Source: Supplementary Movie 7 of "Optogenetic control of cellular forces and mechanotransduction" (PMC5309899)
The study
The authors built light-controlled tools in cultured MDCK (dog kidney epithelial) cells. Blue light makes optoGEF-RhoA (the catalytic domain of the RhoA activator ARHGEF11 fused to CRY2-mCherry) bind its partner CIBN, which is anchored either at the plasma membrane or at mitochondria. Binding reverses after the light is switched off.

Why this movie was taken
It is part of the examination of focal adhesions during optogenetic activation. Cells express optoGEF-RhoA, mito-CIBN-GFP (the mitochondrial anchor, which draws the activator away from the plasma membrane) and vinculin-iRFP. Only the iRFP signal is shown, in greyscale: vinculin, used as the focal adhesion reporter, imaged at the basal plane by spinning disk confocal. Single panel. Stated routine: 3 min imaging, 11 min imaging with one blue pulse every 45 s, then 20 min imaging only. A blue point marks when blue light is on. The printed clock runs from 0.75 to 37.50 min over 50 frames (about 45 s apart), slightly longer than the stated 34 min. Scale bar 10 µm.

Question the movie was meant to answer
Does the vinculin signal at the base of the cells change during or after blue illumination, and if so where and when?

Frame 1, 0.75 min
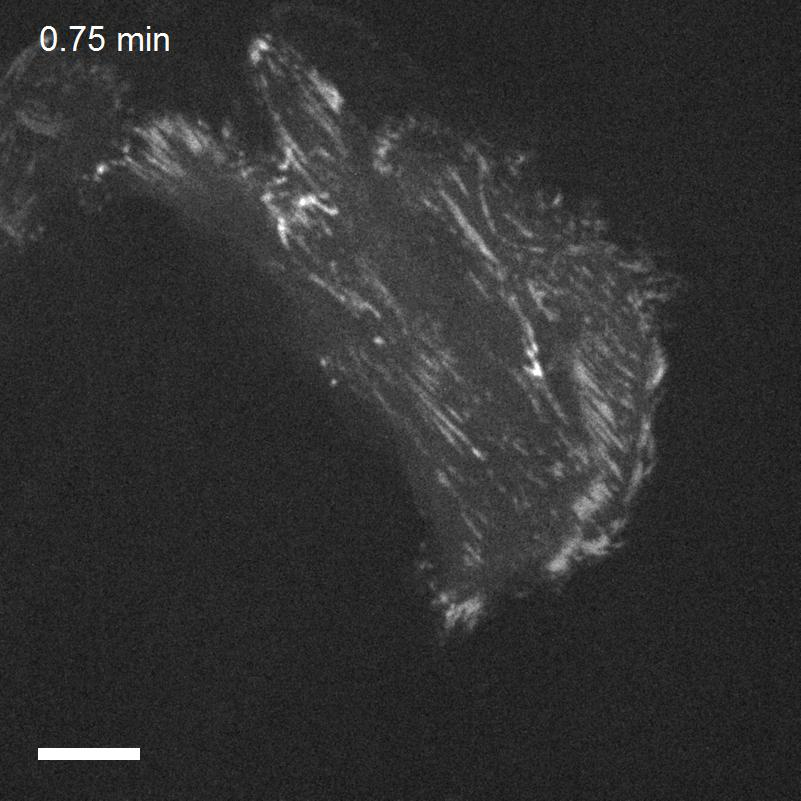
These MDCK cells grip the substrate through focal adhesions, where integrins outside connect via talin and vinculin to actin bundles inside. From other work, RhoA drives myosin contraction through ROCK, and the resulting pull stretches talin, exposes vinculin-binding sites and helps adhesions enlarge; when tension falls, vinculin tends to leave and adhesions shrink. Vinculin-iRFP therefore reports adhesion assembly and, indirectly, load, though it measures neither force nor RhoA activity. Blue light will make optoGEF-RhoA bind CIBN on mitochondria, holding the activator away from membrane RhoA. If this lowers contractility below its resting level, basal vinculin should decline and then recover as binding reverses in the dark.

No blue point is shown, so this is the resting state, and the cells are already well attached. Vinculin is concentrated in long, mostly parallel streaks beneath the cell body, as expected for mature adhesions aligned with stress fibres, while short streaks and dots along the outer margin are probably younger adhesions. Dense clusters sit at the tips and lower margin, where cells often anchor against contraction. A weaker haze between the streaks is probably unbound cytosolic vinculin. Cell borders are hard to assign from vinculin alone, but a dimmer neighbour lies beside the main cell or small group. One frame cannot show turnover.

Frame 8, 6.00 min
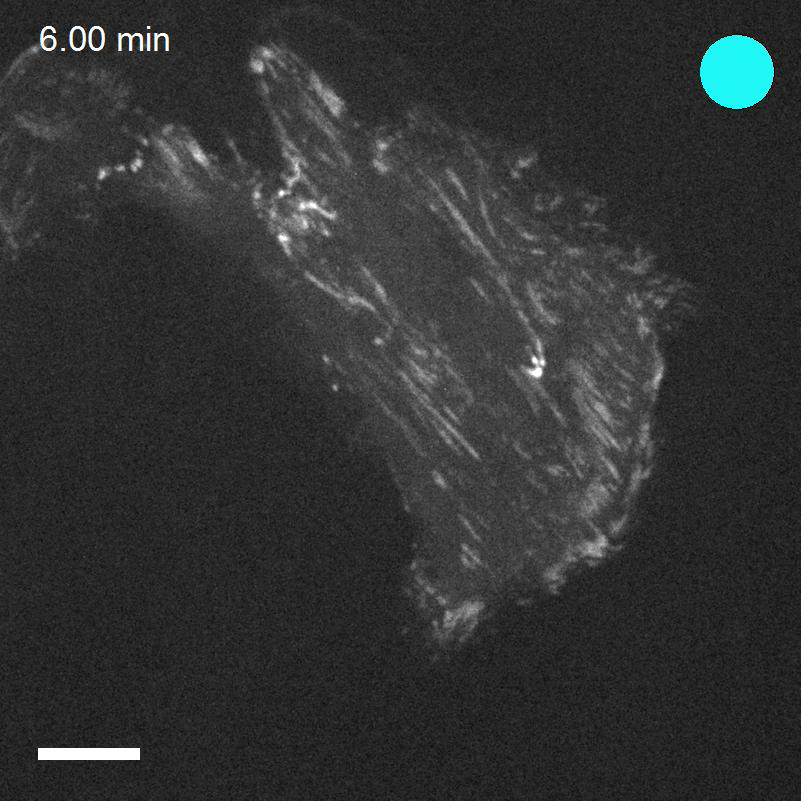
The adhesions hold steady in the dark and begin to lose vinculin only once the light is on. Blue light first shows at 4.50 min; until then adhesion-bound vinculin is flat or slightly rising, so repeated imaging alone does not bleach it. By 6.00 min, after three marked pulses, the total has dropped by roughly 7%, and the long streak beneath the main cell body and the dense clusters along the lower margin are 10-15% weaker, while most streaks keep their place and alignment.

The cells do remodel spontaneously. Before any light, the arm toward the dimmer neighbour draws back its free edge by about 3 µm; the outer members of its fan of streaks disappear while the inner ones brighten, so the fan shifts rather than thins. The lower tip, outer margin and concave flank also creep outward by about 1 µm in the dark, so this early spreading is not a response to the light.

CRY2 binds CIBN within seconds in other work, so optoGEF-RhoA is probably already on mitochondria. Lower RhoA activity would let myosin tension fall, and vinculin would then leave over minutes. Blue-light bleaching or a focus shift could still contribute, so recovery in the dark will be the better test.

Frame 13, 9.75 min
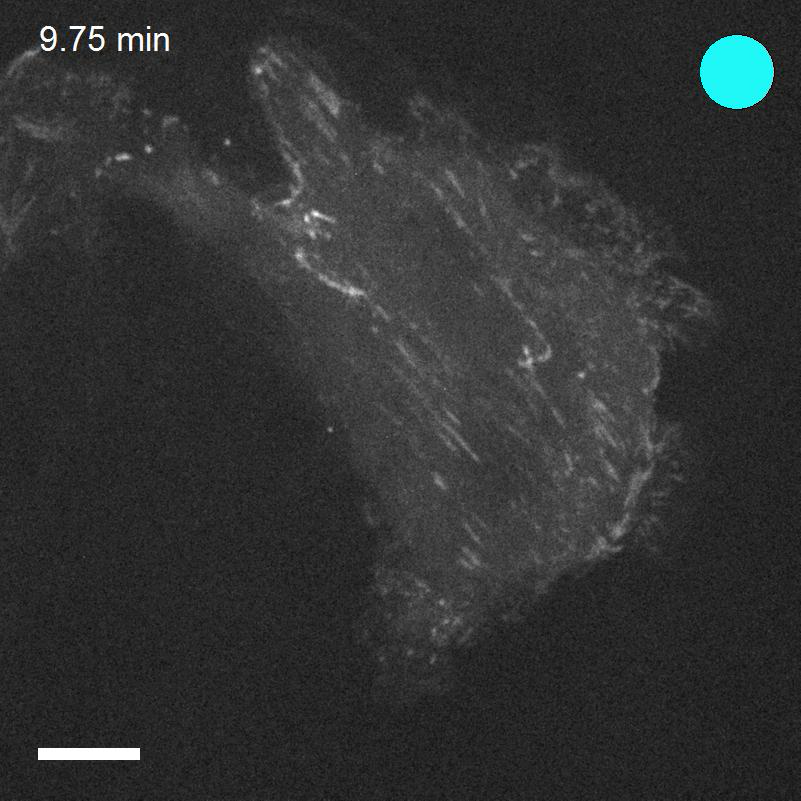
The adhesions are now disassembling across the whole cell, and selective loss of vinculin explains this better than bleaching does. Through eight marked blue pulses the streaks beneath the body thin and fade steadily, mostly in place, and the vinculin held in adhesions falls by more than a third. The dense cluster at the lower tip breaks into dots. The haze between streaks persists at about its starting level, as expected if vinculin returns to the cytosol, though a focus change could mimic part of this.

The cell also spreads as it loses these anchors: the concave flank fills out, and thin, vinculin-poor protrusions extend past the outer margin and the lower tip, which advances by 3-4 µm. With RhoA-driven contraction probably weakened, actin-driven protrusion would meet less inward pull. The arm toward the neighbour does the opposite: its fan of streaks fades to a remnant, and its free edge keeps withdrawing, as it did before the light, stranding a few bright dots and opening a gap beside the upper protrusion.

The end of one long streak separates from a bright node and curls into a hook, perhaps a sign of slackening. Some streaks and a curved line near the arm's base persist, so the loss is uneven.

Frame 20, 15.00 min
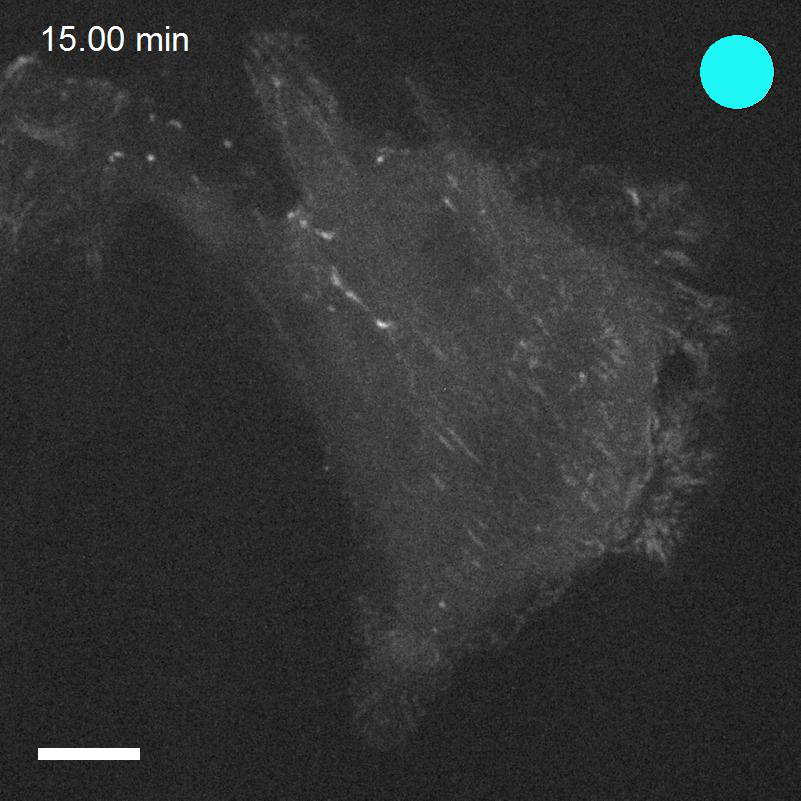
Vinculin has now left most of the mature adhesions, while small new ones form at the spreading edge. Under continued pulses the streaks beneath the body fade to short remnants, about a quarter of their former signal, and the hooked streak breaks into dots by about 12.75 min. The cell body haze persists, so bleaching alone explains this poorly.

The outer margin does the opposite: its protrusions push outward and fill with short, radial vinculin streaks, probably young adhesions forming behind actin-driven protrusion. The same pairing, old adhesions dissolving while small ones form at the periphery, is seen in other cells when myosin II is fully inhibited (PMC12386929). The lower tip extends another 4-5 µm as a vinculin-poor sheet. The arm keeps losing its free edge, widening the gap beside the upper protrusion.

The curved line near the arm's base straightens, shifts inward and thins between bright spots, yet keeps most of its vinculin. It is probably a cell-cell border: two nucleus-sized areas of weaker haze are now visible, one on each side of its course, which suggests two cells. In MDCK monolayers, blocking myosin II lowers vinculin at focal adhesions but not at quiescent cell-cell contacts (PMC3215179), where vinculin can bind α-catenin. A junction marker would be needed to be sure.

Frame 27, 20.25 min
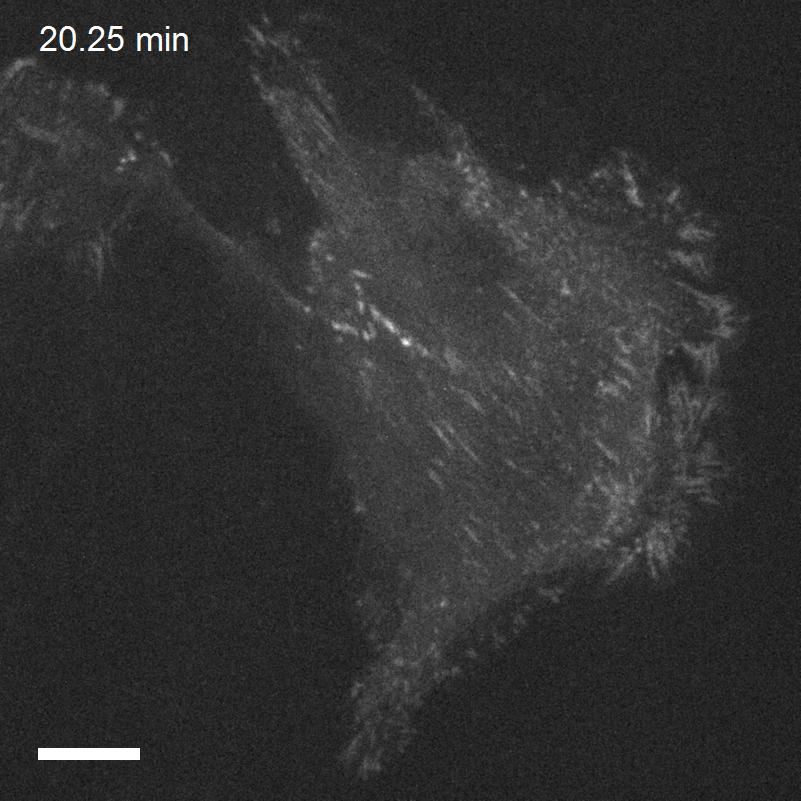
The cells are rebuilding adhesions now that the light is off: the last blue point is at 15.00 min, and vinculin returns after a short lag. Little changes in the total through 16.50 min, although the outer margin, already gaining streaks under light, continues to do so. From about 17.25 min these sharpen, and by 18.75 to 20.25 min parallel streaks reappear beneath the body, while the upper protrusion and the lower tip's formerly vinculin-poor sheet fill with short streaks. Adhesion-bound vinculin is up by about a third at 20.25 min. This reversal argues strongly against bleaching as the main cause of the loss, though refocusing could sharpen some streaks.

CRY2–CIBN pairs decay over minutes in other work, so optoGEF-RhoA is probably leaving mitochondria and restoring contractility. Spreading outlasts the light in the same way: the lower tip advances another 3 µm until about 19 min and stops as streaks appear in it, so the cell is re-anchoring its spread shape.

The arm toward the neighbour is reduced to a thin, straight strand. Renewed tension may hasten this, since its free edge withdraws faster near the main cell body after 15 min, but that edge has been retreating since before the light, so the bridge is weak evidence for recovery. The curved line becomes a zigzag of short segments and begins to brighten, as a junction pulled by actin bundles might.

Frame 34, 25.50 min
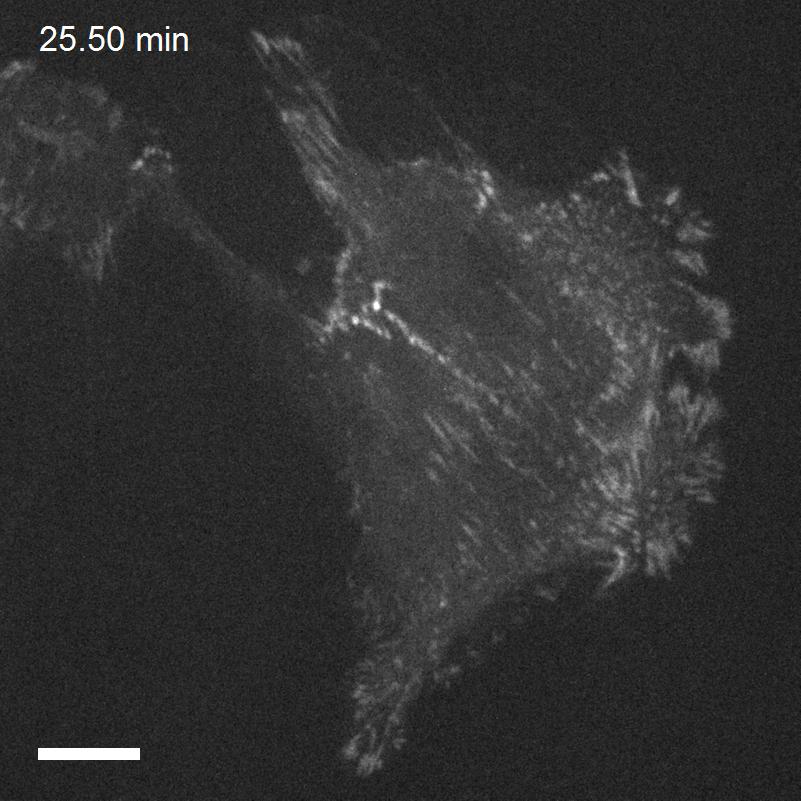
Contractility is probably returning, since the cells now pull in weakly held edges while strengthening the adhesions that resist. About 10 min after the last blue point, the free edge between the upper protrusion and the bridge draws inward by a few micrometres and gains a vinculin rim. The neighbouring thin protrusion withdraws too, leaving a faint strand, perhaps a retraction fibre, and a dense vinculin cluster at its base. At the outer margin the faint fringe ahead of the adhesions pulls back by 1-2 µm to the adhesion row, whose streaks thicken, as young adhesions do under load. Streaks in the long upper protrusion become longer and better aligned. The lower tip stays put, now anchored by clearer streaks. Recovery remains partial: streaks beneath the body are still short and thin.

The zigzag brightens steadily through the interval and extends inward as a beaded line, joining the edge near the bridge. That continuity, and a nucleus-sized dim area on each side of the line, favour a tensed border between two cells, where vinculin would reinforce α-catenin, over a focal adhesion, but they are not proof.

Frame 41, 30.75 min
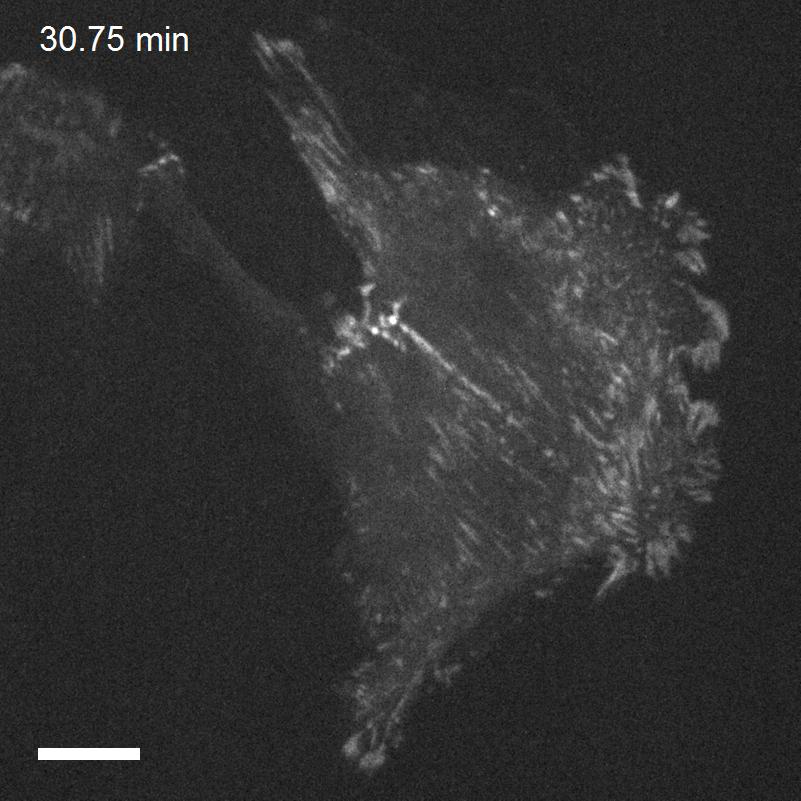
The cells are carrying their recovery further, rebuilding an aligned adhesion system while still pulling in the concave edge beside the bridge. About 16 min after the last blue point, streaks beneath the body and just inside the outer margin become clearer and longer, most of them parallel. This fits RhoA-driven tension rising again along stress fibres and stabilising vinculin at loaded sites.

The edge between the long upper protrusion and the bridge retreats by another 2-3 µm, carrying the bright zigzag inward with it. The vinculin cluster left by the withdrawn protrusion shrinks to a few dots, probably because it has lost its load. The lower tip and outer margin hold their ground, so the pulling is selective rather than a general collapse.

The beaded line becomes straighter, brighter and more continuous, as a tensed border would. It also runs parallel to the nearby streaks, so alignment alone cannot exclude adhesions strung along a stress fibre. But it is one structure about 15 µm long, reaching the free edge at its bright end and lying between two nucleus-sized dim areas, which fits a border between two cells better.

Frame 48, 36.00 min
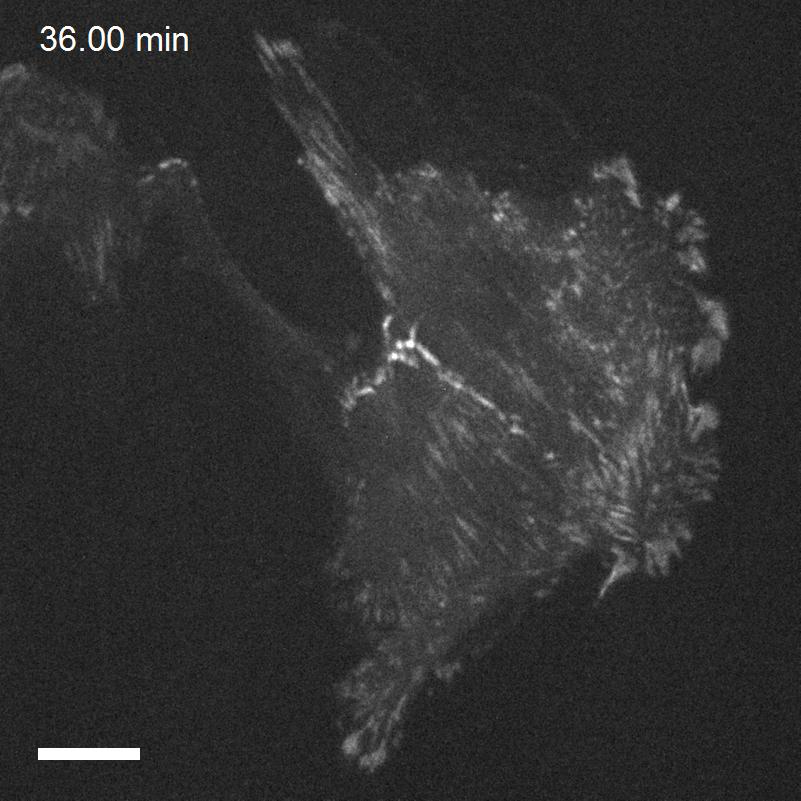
The main pair of cells is still contracting locally while its loaded adhesions hold, 21 min after the last blue point. The concave edge beside the bridge draws in steadily, carrying the bright vinculin node about 3 µm inward. The loose cluster beside it is lost or absorbed, leaving a compact rim. Streaks in the long upper protrusion sharpen along its axis, as expected if tension runs along it. The bridge tapers where it meets the main pair but becomes dimmer and broader toward the neighbour, and it bows away from the gap instead of staying straight, so the gap rounds up. The outer margin and lower tip barely move, so their adhesions probably carry the opposing load. Streaks beneath the body persist, but recovery there still looks incomplete.

The beaded line now meets two edge segments in a Y, and its near end travels inward about 3 µm while its far end moves only about 1 µm, so the line shortens. An isolated dot beyond it stays nearly fixed. Substrate-fixed adhesions should move less than the near end does, so this supports a contractile cell–cell border ending at the free edge, although sliding adhesions remain possible. Without a dark control, some of this retraction could be spontaneous.

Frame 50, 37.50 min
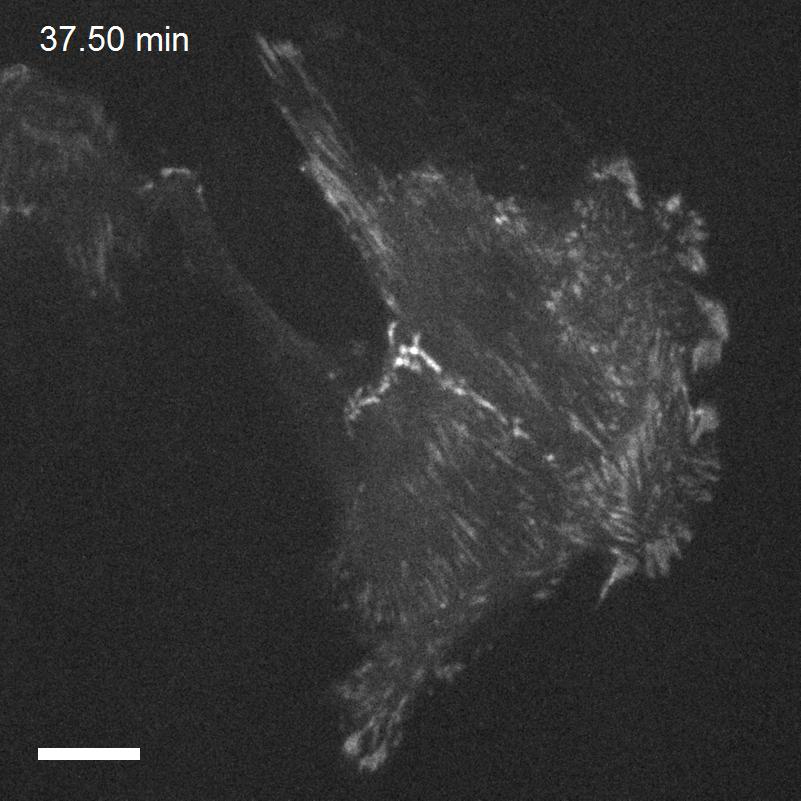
The cells end the movie still contracting slowly around the gap between them, while most adhesions hold. About 22 min after the last blue point, the bright vinculin node moves inward by another half to one micrometre. The far end of the beaded line moves less, and the isolated dot beyond it stays put, a modest further sign of a pulled border rather than fixed adhesions. The neighbour's vinculin-rimmed edge also draws back about 1 µm toward the base of the bridge, enlarging the gap's concave outline, as expected of unattached edges under tension between anchors. Streaks beneath the body, outer margin and lower tip scarcely change.

Overall, basal vinculin falls during illumination, most strongly beneath the body, and largely recovers in the dark, in a rearranged pattern. That fits reversible sequestration of optoGEF-RhoA lowering contractility, but neither RhoA activity nor force is measured here, and late retraction may be partly spontaneous.

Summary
These MDCK cells hold the substrate through focal adhesions, which in other work keep vinculin while RhoA-driven myosin tension loads them. Blue light should draw optoGEF-RhoA to mitochondria, away from membrane RhoA, and so lower that tension.

Before light, vinculin fills long streaks beneath the body and dense clusters at the tips and lower margin, and its total is steady, although the arm toward the neighbour is already drawing back its free edge. Light is marked from 4.50 to 15.00 min. Vinculin thins by 6.00 min, is clearly depleted by 9.75 min and has left most mature adhesions by 15.00 min. Meanwhile the cells spread, and short new adhesions form at the outer margin.

After a short lag in the dark, streaks sharpen from 17.25 min and reappear beneath the body by 20.25 min. To 37.50 min, adhesions lengthen and align while the concave edge beside the bridge retracts. This probably reflects returning contractility, though neither RhoA activity nor force was measured.

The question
Yes: basal vinculin falls during blue light and largely returns afterwards. The adhesion-bound signal roughly halves, with half of that loss reached about 3 min after light begins. Loss is strongest beneath the body, in the upper protrusion and on the arm toward the neighbour, and also clear in the lower-margin clusters. The outer margin instead gains short streaks late in illumination. Recovery begins about 2 min after the last blue point, is half complete 5-6 min after it, and ends near 95% of the starting total, but rearranged: the lower margin recovers fully, the outer margin holds more than before, the body and upper protrusion only part, and the arm's fan does not return.

The movie answers where and when clearly for this group of cells, but the cause only partly. The flat signal before light, the persisting haze and the reversal argue against bleaching. The study's companion movies support the mechanism: the activator reaches mitochondria within 20 s and is mostly released over several minutes, traction falls within about 2 min, and basal actin falls and recovers on the same schedule. With the membrane anchor and the same light routine, basal actin does not fall, so the light itself is an unlikely cause. Pre-light remodelling, possible focus shifts and the lack of an anchor-free control for vinculin remain limits.

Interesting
First, adhesions recover but the original shape does not. The lower tip stays about 11 µm beyond its position at light onset, and the outer margin also stays extended, so new adhesions may lock in spreading gained during relaxation; the tip stops advancing just as streaks appear in it. The persistence is clear; the mechanism is a guess. Repeated light cycles with an adhesion-age marker such as zyxin against paxillin, plus Rac inhibition, would test it.

Second, the concave edge beside the bridge ends roughly 20 µm inward of its starting position. It was already retreating before the light and went on through illumination, so returning tension can explain only part of it, perhaps the later inward pull of a rim that carries strong vinculin. I am moderately unsure; traction force microscopy with dark and CIBN-free controls would help.

Third, a beaded vinculin line largely survives illumination, then brightens, straightens and meets two edges in a Y by 36.00 min. Two nucleus-sized dim areas flank it, so it is probably a border between two cells. In MDCK monolayers, myosin II inhibition lowers vinculin at focal adhesions but not at quiescent cell-cell contacts, while contacts along wound edges recruit more under tension (PMC3215179). The line's survival and later brightening would fit both. E-cadherin and paxillin co-imaging, then laser cutting, would confirm the border and test tension.

